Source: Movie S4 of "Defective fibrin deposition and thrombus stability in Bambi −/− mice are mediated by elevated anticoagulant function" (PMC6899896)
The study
The authors injure the wall of cremaster muscle arterioles in living, anaesthetised mice with a pulsed laser, film the response by intravital microscopy, and test what BAMBI, a transmembrane protein found in endothelial cells and platelets, does in it.

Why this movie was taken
It compares one mouse of each genotype, side by side. Left, blue frame: Bambi flox/flox control. Right, red frame: Bambi flox/flox Tie2-Cre+, in which Bambi is deleted in the endothelium. Grey is brightfield. Green is platelets (DyLight 488 antibody to platelet glycoprotein Ib-beta); red is fibrin(ogen) (injected Alexa 647-labelled fibrinogen); yellow means both in the same region. 63x water-immersion objective. Scale bar 10 µm. Printed clock (hh:mm:ss.ms) runs from 0 to about 3 min 42 s in the right panel; the moment of injury on this clock is not stated.

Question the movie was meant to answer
Does deleting Bambi in the endothelium change platelet and fibrin signals at the injury site over time, and if so, how?

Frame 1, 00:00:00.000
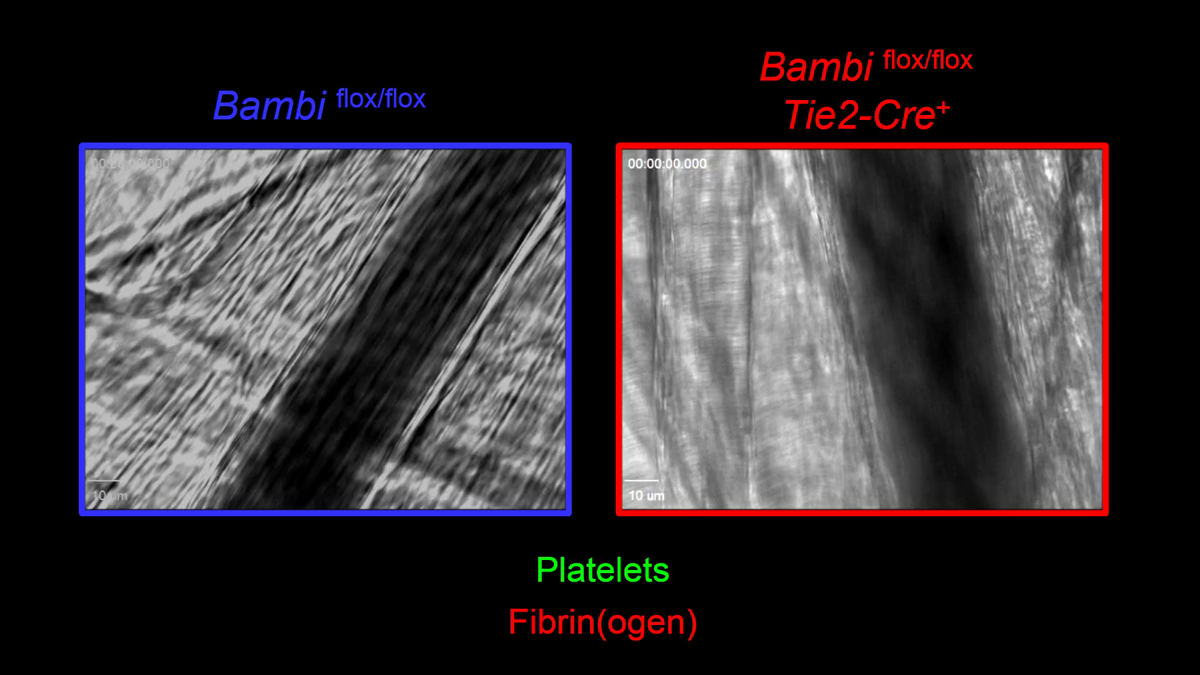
Each panel shows a living cremaster arteriole, roughly 30 to 40 µm across by the scale bar, running through striated muscle. Its endothelium normally keeps blood fluid: nitric oxide and prostacyclin restrain platelets, while thrombomodulin, heparan sulphates and TFPI restrain coagulation. From other work, laser injury activates or damages this lining, so that tissue factor drives thrombin generation. Thrombin activates platelets and cleaves fibrinogen to fibrin, as flow delivers new platelets and strips off weakly held ones.

BAMBI is a TGF-β-family pseudoreceptor without a working kinase domain, known to modulate signalling. Deleting it in the endothelium asks whether it helps set the balance between anticoagulant and prothrombotic wall. Tie2-Cre can also recombine in blood-forming cells, so platelet BAMBI may be affected too.

At clock zero neither vessel holds a detectable thrombus: no platelet or fibrin(ogen) signal rises above background along either wall. Circulating labelled platelets and fibrinogen are probably too fast or dilute to register. Both lumens are uniformly dark because packed red cells absorb light, and the lengthwise streaks in the control fit flowing blood, though one frame cannot prove flow. Both walls look continuous, with no visible lesion, so this is a clot-free baseline, whether or not the laser has just fired.

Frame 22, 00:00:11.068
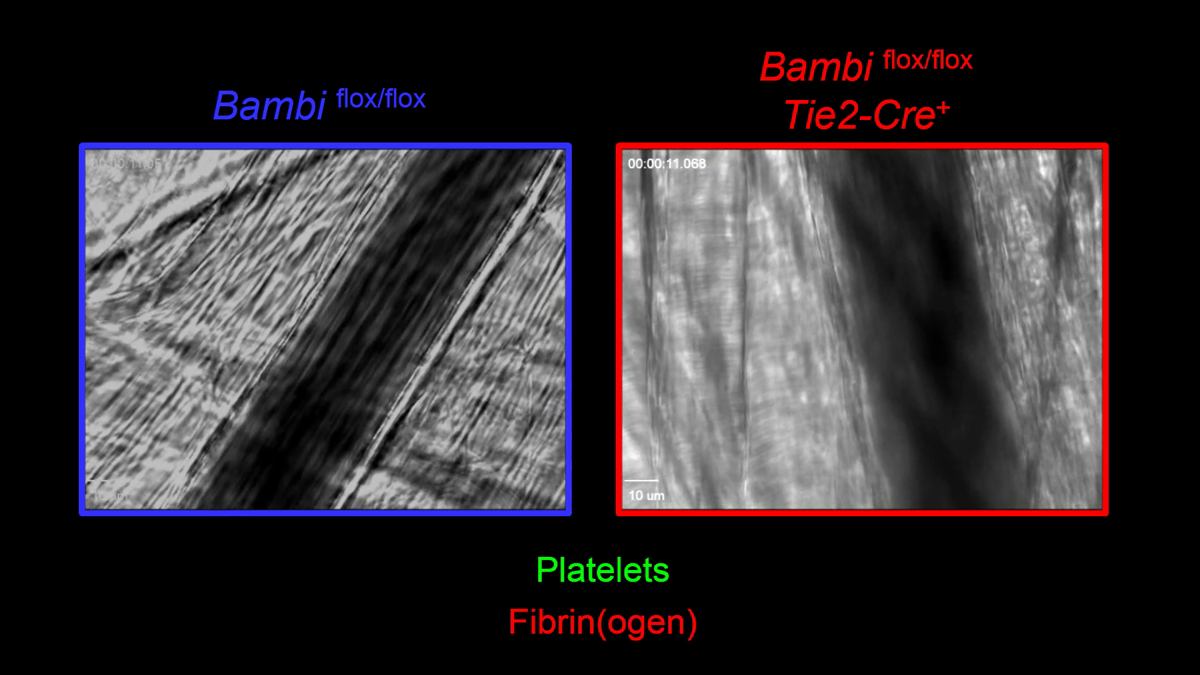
Both arterioles stay free of thrombus for these 11 seconds: no platelet or fibrin(ogen) signal appears along either wall. Blood is very probably still flowing in the control, because the lengthwise streaks in its lumen rearrange from frame to frame, as moving red cells would make them do; flow is harder to judge in the smoother lumen of the Bambi-deleted vessel. Neither vessel clearly constricts or shows a wall lesion, and the sideways shift of the control vessel with its surrounding muscle is tissue movement or refocusing.

In other laser-injury studies, platelets usually begin to accumulate within seconds to tens of seconds, so either the laser has not yet fired or the first deposits are still below detection. The Bambi-deleted wall shows no visible spontaneous clot in this short window, so any loss of endothelial restraint probably needs an injury to reveal it. The genotypes cannot yet be told apart.

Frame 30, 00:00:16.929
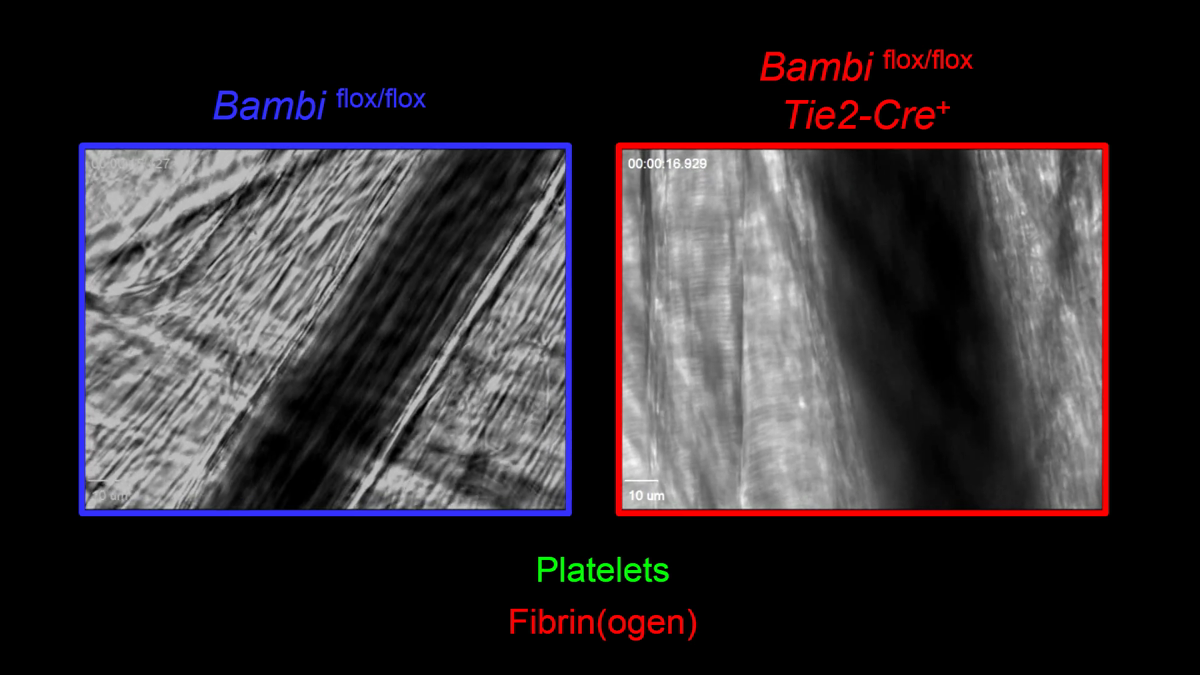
Neither arteriole has begun to form a thrombus by about 17 seconds: no platelet or fibrin(ogen) signal rises along the control or the Bambi-deleted wall. Red cells very probably keep flowing through the control, whose lengthwise lumen streaks continue to rearrange.

The Bambi-deleted vessel may just have been injured. Its clock skips from 14.4 to 16.9 seconds, and in the paper's companion movies such skips come shortly before the first platelets, so they probably mark laser pulses. Right after the skip its lumen turns darker and looks about 6 µm wider, with blurred edges. That is weak evidence for dilation, because a small change of focal plane during the pause could do the same; more packed red cells in the light path could also darken it. It is not a clot signal.

With no visible lesion or deposit in either vessel, any response is still below detection. The genotypes therefore share a clot-free state, and nothing yet bears on BAMBI's role.

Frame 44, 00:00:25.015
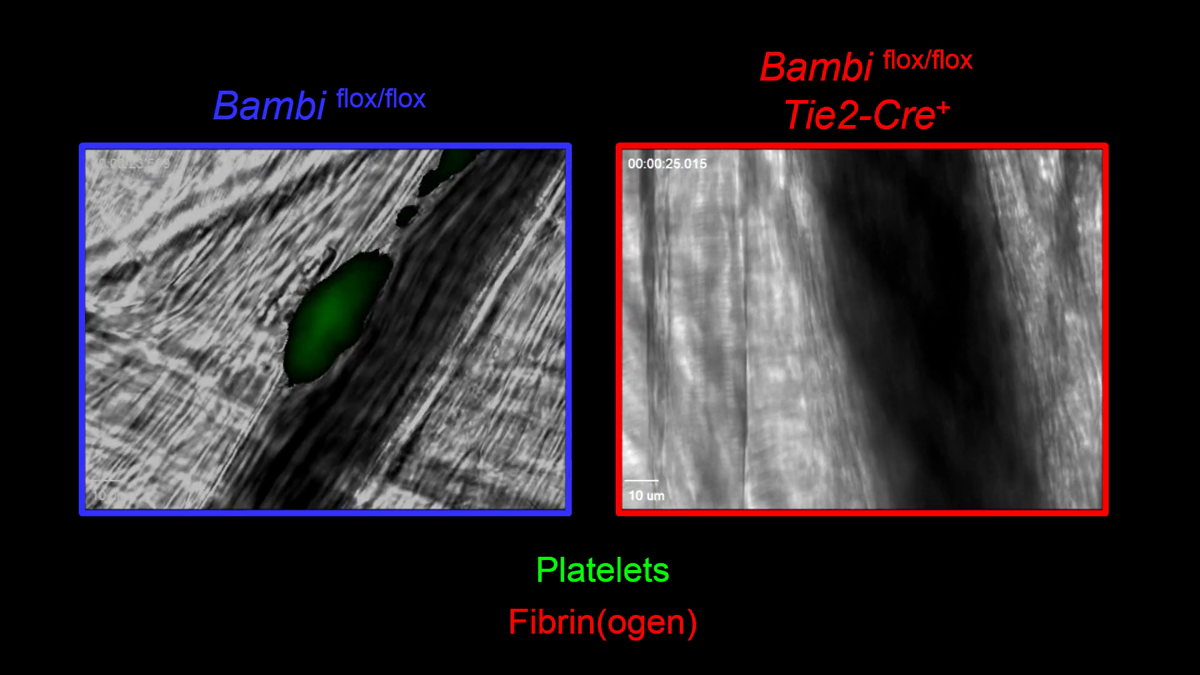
The control arteriole has been injured and is now building a platelet thrombus. The wall breaks up at about 18 seconds into a cluster of small rounded bodies, very probably laser damage with debris, bubbles or a few escaped red cells. Platelets collect there by 19.5 seconds. Their mass spreads fast along the wall into a spindle about 40 µm long while its centre brightens, as expected if arriving platelets outnumber those swept away and pack together. Probably adhesion through GPIb and exposed matrix, plus thrombin, ADP and thromboxane, drives this recruitment. Smaller, dim platelet patches also lie farther along the same wall, as secondary deposits or drifting aggregates.

Streaks still rearrange in the lumen, so blood very probably flows past the thrombus. Fibrin(ogen) is not yet detectable, so visible platelet accumulation comes first here.

The Bambi-deleted vessel shows neither lesion nor deposit. Its clock skips again between 18.0 and 19.5 seconds, so one or two laser pulses have probably been fired there too, with no visible effect so far. Either the pulses did little damage or this wall responds more slowly; because the firing is inferred, this is not yet evidence about BAMBI.

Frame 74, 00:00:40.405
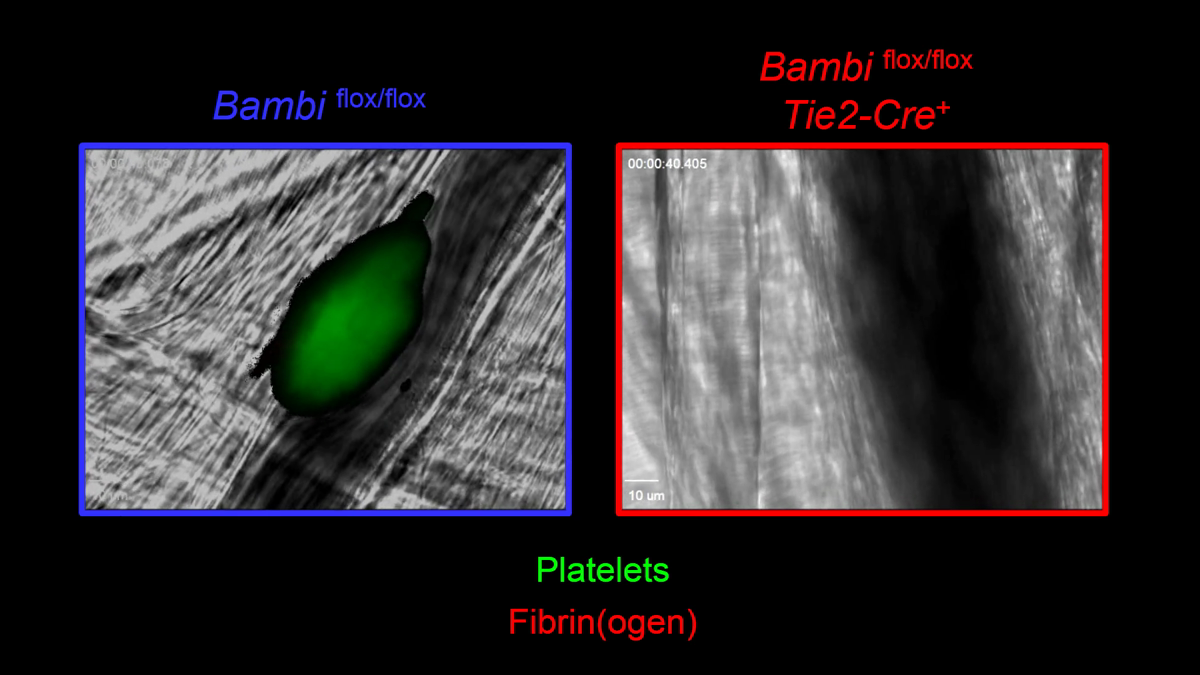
The control thrombus is still in net growth: platelets keep adding faster than flow removes them. Over 15 seconds the mass lengthens from about 40 to 60 µm, thickens and bulges from the injured wall well into the lumen, and its brighter interior suggests more, or more tightly packed, platelets. Activated platelets probably recruit others through ADP, thromboxane and fibrinogen-bridged αIIbβ3. A short tail forms at one end, probably loose platelets drawn out by flow, while streaks still rearrange in the narrowed channel, so blood very probably still passes. The separate patches farther along the wall soon vanish, which favours weakly held or drifting aggregates. In the last second or so, faint grains at detection threshold gather on the tissue side of the mass, perhaps the first fibrin(ogen).

In the Bambi-deleted vessel, a small platelet patch appears at the wall near 33 seconds, reaches about 15 µm, then shifts roughly 8 µm along the wall within a second and is gone by 37. It was probably a briefly tethered aggregate that flow carried off. It comes about 14 seconds after the second probable laser pulse, so it could mark a weakly injured wall; no lesion is visible there. Without a lasting deposit, the genotypes remain hard to compare.

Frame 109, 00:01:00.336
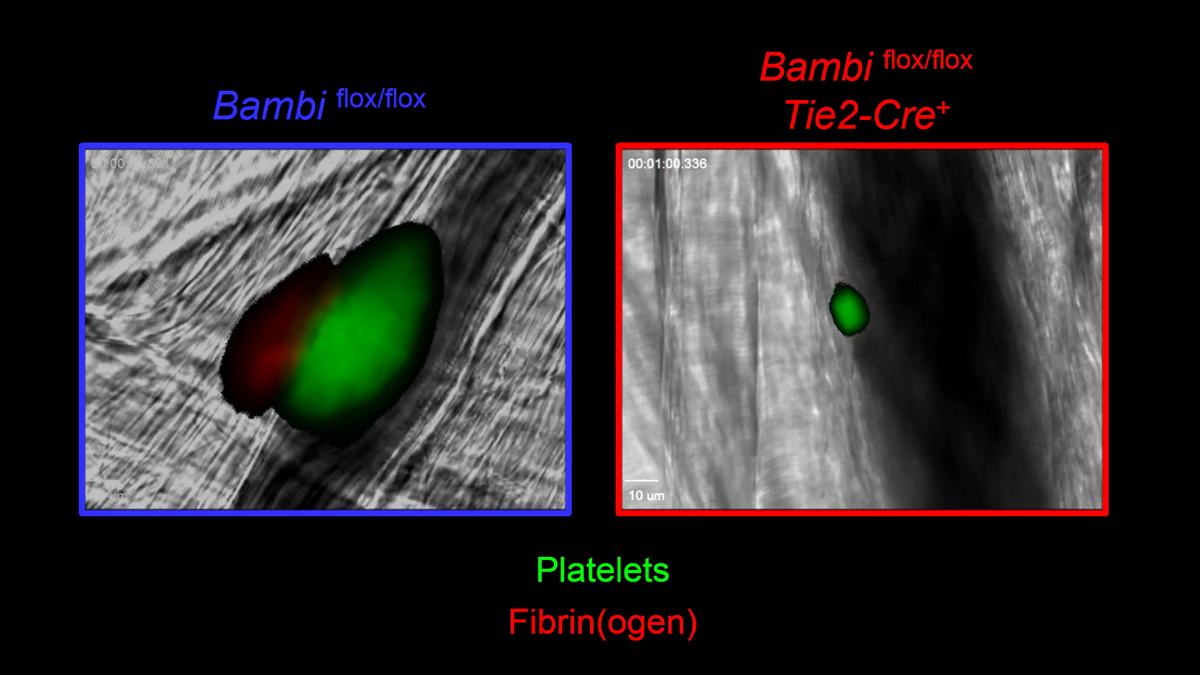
The control thrombus now enters a coagulation phase. Fibrin(ogen) becomes clear at about 44 to 45 seconds, roughly 25 seconds after the first platelets, then spreads and brightens along the tissue side of the platelet mass. It reaches beyond the apparent wall line and overlaps platelets only in a narrow seam. Plasma fibrinogen probably leaks through the injured wall, where tissue factor-driven thrombin converts it to fibrin, while flow dilutes thrombin on the lumen side. The label alone cannot separate fibrin from trapped fibrinogen.

The platelet mass brightens and gains about a fifth in area, nearly all of it before 50 seconds; it then loses its tail and levels off, so packing and shedding probably now offset recruitment.

In the Bambi-deleted vessel, a platelet speck shows at 50 seconds, disappears for two frames, and from about 54 seconds persists and grows to about 15 µm, brightening fastest in the last few seconds. Its persistence suggests true adhesion, although no lesion is visible. If the pauses in its clock mark the laser pulses, lasting capture takes over 30 seconds there against one or two in the control, as a weaker injury or a less adhesive wall would give. Fibrin(ogen) is absent, but this clot is still young, so no genotype difference follows.

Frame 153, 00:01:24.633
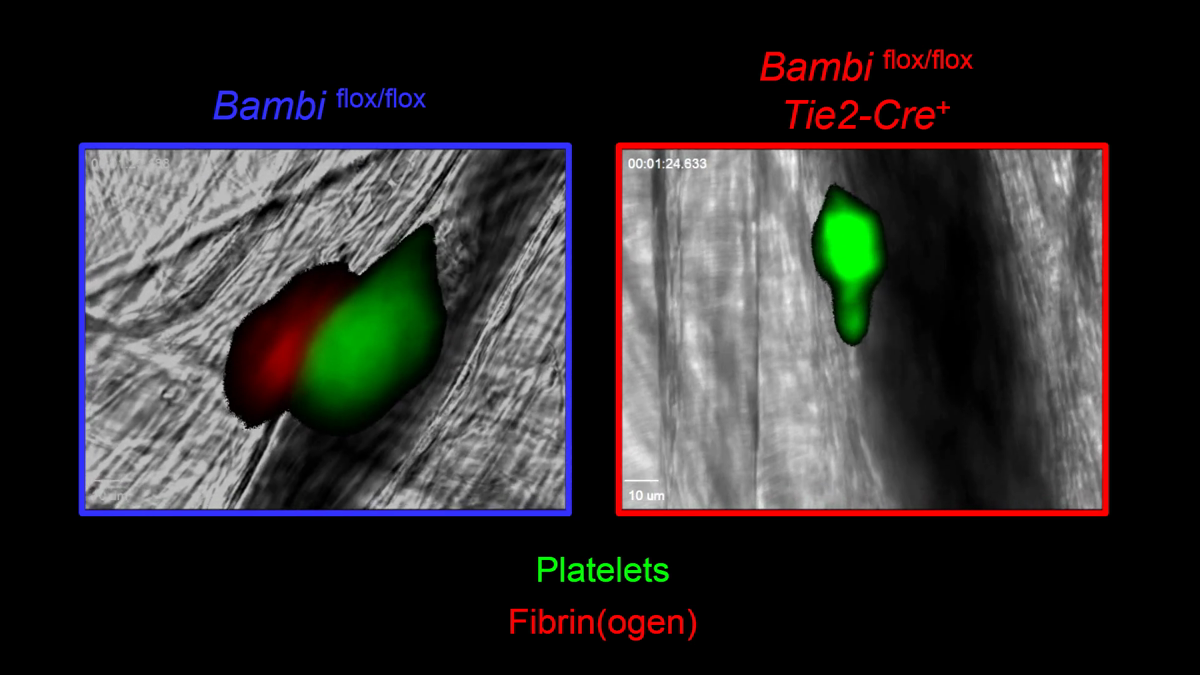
The control thrombus passes from growth into net platelet loss, and the loss comes as breaks. Its platelet mass draws out a tip along the lumen, about 70 µm end to end, that keeps lengthening until about 83 seconds and then vanishes within one second. Flow has very probably snapped off loose outer platelets. The core stays bright, so the body is retained, while fibrin(ogen) on the tissue side keeps brightening. That suggests thrombin remains active at the wall.

The Bambi-deleted vessel is now clearly recruiting platelets: its deposit roughly triples in length to nearly 50 µm and its core becomes very bright. The bulk advances about 15 to 20 µm along the wall while the far end stays put, joined by a thinning neck. Neighbouring muscle does not move with it, so flow is probably dragging a still-tethered mass, or platelets are adding mainly at one end.

Fibrin(ogen) remains undetectable 31 to 34 seconds after this deposit began, against roughly 25 in the control. If the clock pauses mark its laser pulses, the delay since injury is already about 65 seconds. This first hint of delayed coagulation is tentative, with inferred injury times, possibly unequal injuries and one mouse each.

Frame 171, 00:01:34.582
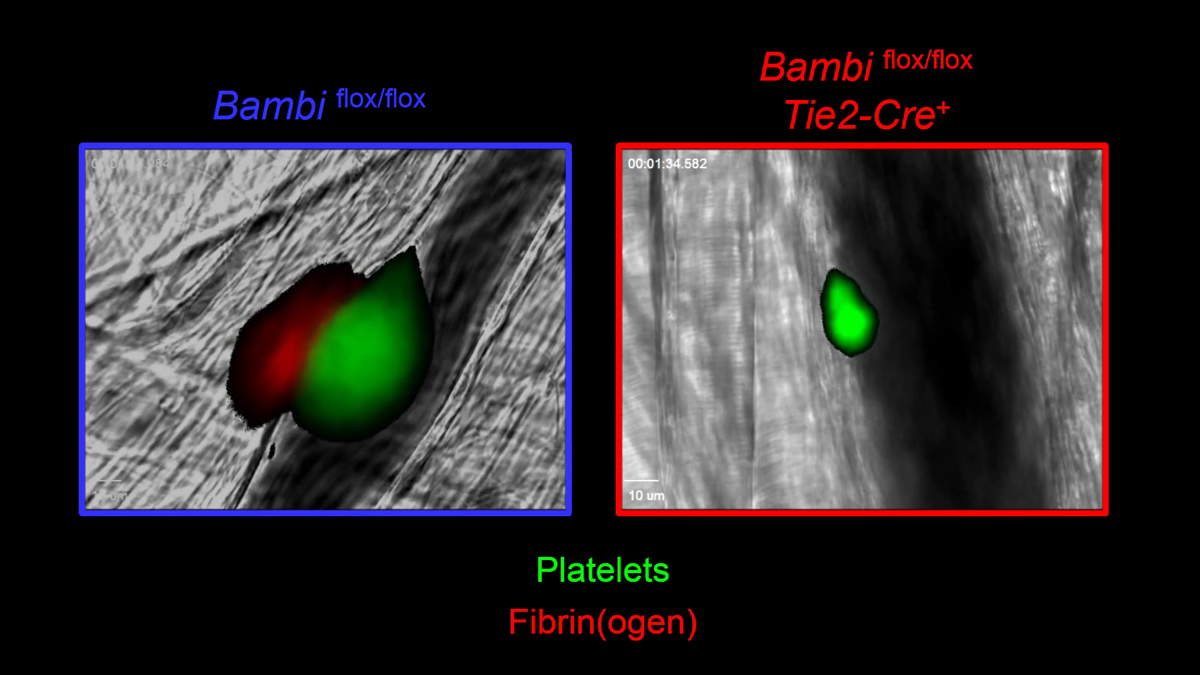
The Bambi-deleted vessel has embolised most of its thrombus. The mass stays about 50 µm long until 89 seconds; by 91 its large bright bulk has gone, leaving only the segment beyond the neck, about 23 µm long. Because the break falls at or near the thinned neck and the anchored end stays put, this favours the earlier reading of a tethered mass dragged by flow. Drag probably exceeded platelet-platelet cohesion while platelet-wall adhesion held. The remnant then widens and brightens within three seconds, so the wall still recruits platelets.

The control thrombus sends out a dim tip and loses it within about three seconds, but its core and tissue-side fibrin(ogen) persist, as expected if only loose outer platelets shed.

The Bambi-deleted deposit still lacks detectable fibrin(ogen) about 44 seconds after it began, strengthening the hint of delayed coagulation. Weak fibrin support could explain its instability, but one embolus in one mouse cannot show that.

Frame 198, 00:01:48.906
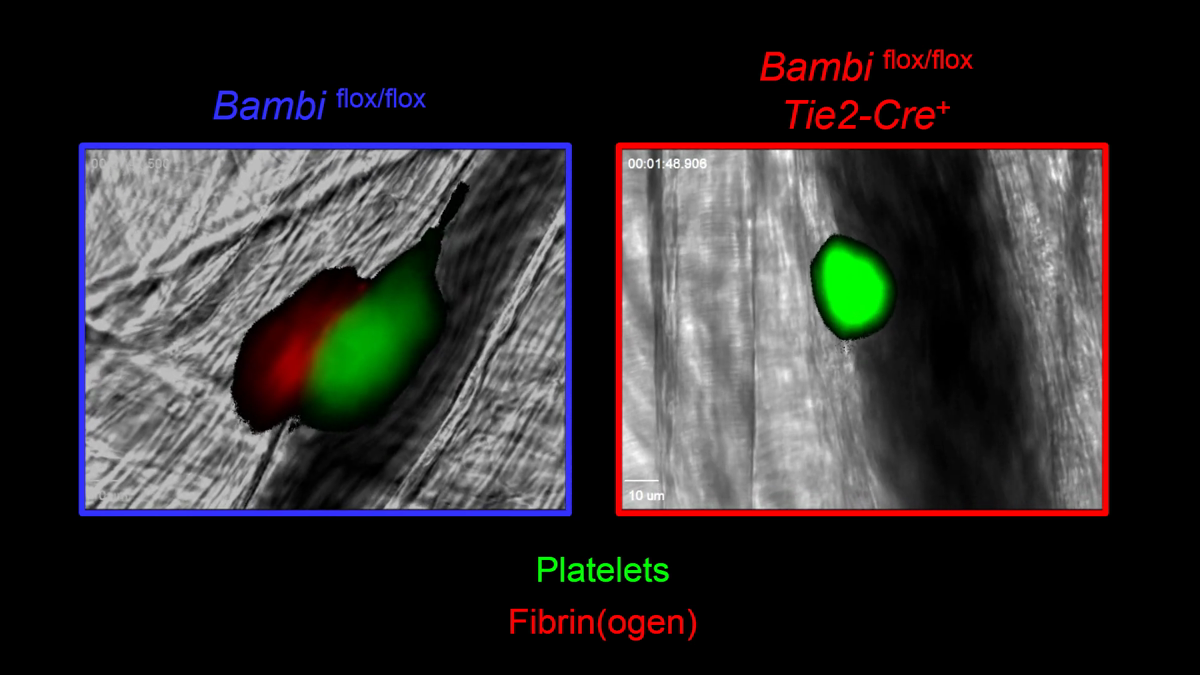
The Bambi-deleted vessel is rebuilding its thrombus on the remnant that survived embolisation. Platelets add steadily, without another visible break, so the deposit roughly doubles in area, to about 25 by 31 µm. It expands into the lumen and along the wall as its bright core spreads. The core signal looks saturated, so platelet gain is probably underestimated. The remnant evidently remains a reactive surface, probably presenting activated αIIbβ3 and releasing ADP and thromboxane.

This deposit still shows no fibrin(ogen) about 59 seconds after it began, so platelet recruitment does not require detectable fibrin(ogen) here. Loss of endothelial BAMBI could limit local thrombin or fibrin formation, but a shallower injury is a serious alternative: only the control showed an obvious lesion and fibrin(ogen) beyond its wall.

The control also rebuilds and breaks, on a smaller scale. Its platelet mass regains about an eighth of its area until 106 seconds, then loses about a fifth of its platelet signal within roughly two seconds as its lumen-side bulge goes and a thin, dim tail is left trailing. Its core and tissue-side fibrin(ogen) stay nearly unchanged, so the break probably runs through the outer platelets, above a clot that holds to the wall.

